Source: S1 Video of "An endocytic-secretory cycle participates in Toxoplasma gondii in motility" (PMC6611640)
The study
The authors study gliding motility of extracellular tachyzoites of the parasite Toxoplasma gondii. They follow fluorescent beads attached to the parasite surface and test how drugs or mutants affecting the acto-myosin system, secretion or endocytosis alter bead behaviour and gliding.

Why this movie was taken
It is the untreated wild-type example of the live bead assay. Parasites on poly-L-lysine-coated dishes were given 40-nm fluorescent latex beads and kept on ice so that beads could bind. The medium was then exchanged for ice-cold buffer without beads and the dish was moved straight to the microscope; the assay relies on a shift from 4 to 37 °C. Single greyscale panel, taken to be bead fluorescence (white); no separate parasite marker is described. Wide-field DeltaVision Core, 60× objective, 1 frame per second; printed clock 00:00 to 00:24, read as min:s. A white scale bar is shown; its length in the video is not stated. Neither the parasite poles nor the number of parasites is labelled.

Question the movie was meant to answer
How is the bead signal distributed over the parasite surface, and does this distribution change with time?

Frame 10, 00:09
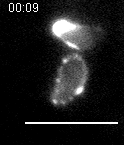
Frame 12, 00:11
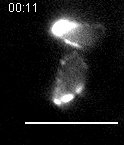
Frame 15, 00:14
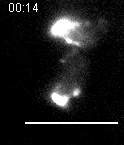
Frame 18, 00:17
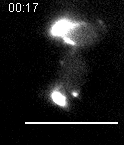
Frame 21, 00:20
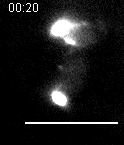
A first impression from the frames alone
Beads fill and leave one flank site repeatedly, in discrete packets. Frames: a patch marks this shoulder from the first in-focus frames. It brightens and compacts at 7-9 s, and the bright mass then reappears nearer the pole at 10-11 s. A streak remains at or just upstream of the old site and compacts into a new bright spot by 12-13 s. That spot splits at 14-15 s and its nearer half is gone by 16 s. The remainder brightens again and joins the cap at 19-20 s. There are thus about three departures, roughly 4-5 s apart, while the site itself creeps poleward by less than about 1 µm (bar taken as 10 µm). The notes describe these as separate stop-and-go events; read together they suggest a semi-fixed cortical waystation or barrier where beads pile up and are released in packets. Inference: a curvature change, a substrate contact, a cortical boundary or a threshold cluster size for engaging the motor could each cause this. A steady membrane flow alone would not predict loading and release at one place.

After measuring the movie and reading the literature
Surface beads reach the parasite's rear in bursts
On one flank of one Toxoplasma cell, tiny beads drew together near the rear and left towards the rear cap in three steps 4-5 seconds apart, but it is untested whether the place is a real barrier or just where clumps of beads lagged behind.

The test that matters, whether pauses recur at one contour position in other cells, did not support a fixed site: 0 of 3 other movies show it. Only S4 could test it, weakly; S2 and S3 could not. A body marker, 3D or fast imaging and motor disruption are not available here.

What is seen is one flank of one cell. A patch sits at 4.4-4.5 um along the contour in frames 2-7. A second patch appears upstream at frame 8 and the two become one compact spot by frames 10-11. Between frames 11 and 12 a mass appears about 1.4 um nearer the pole while a spot remains within 0.2 um of the old place. That spot brightens by 21% over frames 12-14, splits at 15-16, and its nearer half is gone by 17. The last spot changes by only 10-15% and vanishes between frames 20 and 21. So there are three losses, 4 and 5 s apart, but one modest reload.

Several measurements count against repeated filling. Light over the wider shoulder falls during the first gathering and rises only 11% during the reload, so compaction may explain much of it. Arrivals do not balance losses, and the third loss has no measured arrival. The flank outline retracts as much as the spot creeps, so the cell may be tilting or changing shape.

Slow spots also occur elsewhere: on the opposite flank near the other pole, on the upper parasite, in S4 and in Fig 1C's second row. I therefore favour clumps of beads that lag and catch up individually over a fixed gate. This mechanism is inferred. In favour of a gate, both clear jumps begin within about 0.6 um of a place that was bright before capping began. Uniform flow of independent beads would not give this pattern, but flow with sticky aggregates would.

The source paper prints this movie in Fig 1C, where the spots can be seen, but describes only accumulation within about 25 s and draws continuous flow in Fig 8. The nearest earlier paper, PMC5242020, scores bound and capped cells over time. Long stops of motor components and periodic attachment zones are known in Toxoplasma. What remains new is a one-cell description. Sparse beads imaged at 10-50 frames per second with a body marker in many cells would decide: pauses at one position support a gate; scattered pauses end it.

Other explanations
1. Semi-fixed cortical waystation or barrier (first reader): about 10%. For: same place before onset, a reload, and creep that outline retraction could cancel. Against: 1 flank of 1 cell, one modest reload, third spot a leftover, 0 of 3 other movies, slow spots elsewhere.
2. Substrate contact, or tilt/focus geometry: about 20%. For: outline retracts, the spot ends inside the old outline, light is not conserved between windows, one wide-field plane. Against: patch and neighbouring rim are both sharp in f2-10.
3. Unrelated clusters crossing focus: about 13%. For: the third loss has no measured arrival and the first arrival exceeds the shoulder's loss. Against: losses 1 and 2 coincide with a spot appearing poleward.
4. Splice, repeat or stage drift: about 2%. S1 frames all differ; shift is gradual, at most 1.5 px by f11.

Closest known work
Nearest: PMC5242020 (Whitelaw 2017, passages opened): the earlier Toxoplasma bead-capping assay, scored unbound/bound/capped over 0-10 min; capping without the acto-myosin system. Same process; the passages returned give no single-path analysis.
PMC6611640 (source, passages and figures opened): same movie; pauses or packets not described in what I read.
PMC11631758 (2024, passages opened): actin speckles, MLC1 often immobile for tens of seconds, self-organised actin patches; no surface beads in those passages.
PMC9839348 (2022, passages opened): periodic circular attachment zone fixed to the matrix in moving parasites; differs from a site on a non-gliding cell.
PMC12884444 (2025, passages opened): sporozoite traction; cites Quadt 2016 and Munter 2009, which I did not open.
Left as new: only the description, in one cell, of stepwise arrival from one flank.

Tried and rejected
Repeats or splices: none in S1. Drift: 0-1.5 px by f11. Automatic radial contour failed on the neighbour; hand-set contour used. S4 as replicate: each image held about 3 file frames, with refocusing, so no usable kymograph. Upper-cell streak as a second waystation: outer edge x=76-79 to 73 with one step at f17-18; cap saturation hides any release. My earlier statement that each loss coincides with an arrival is withdrawn: it fails for the third loss. Two last searches found nothing closer.

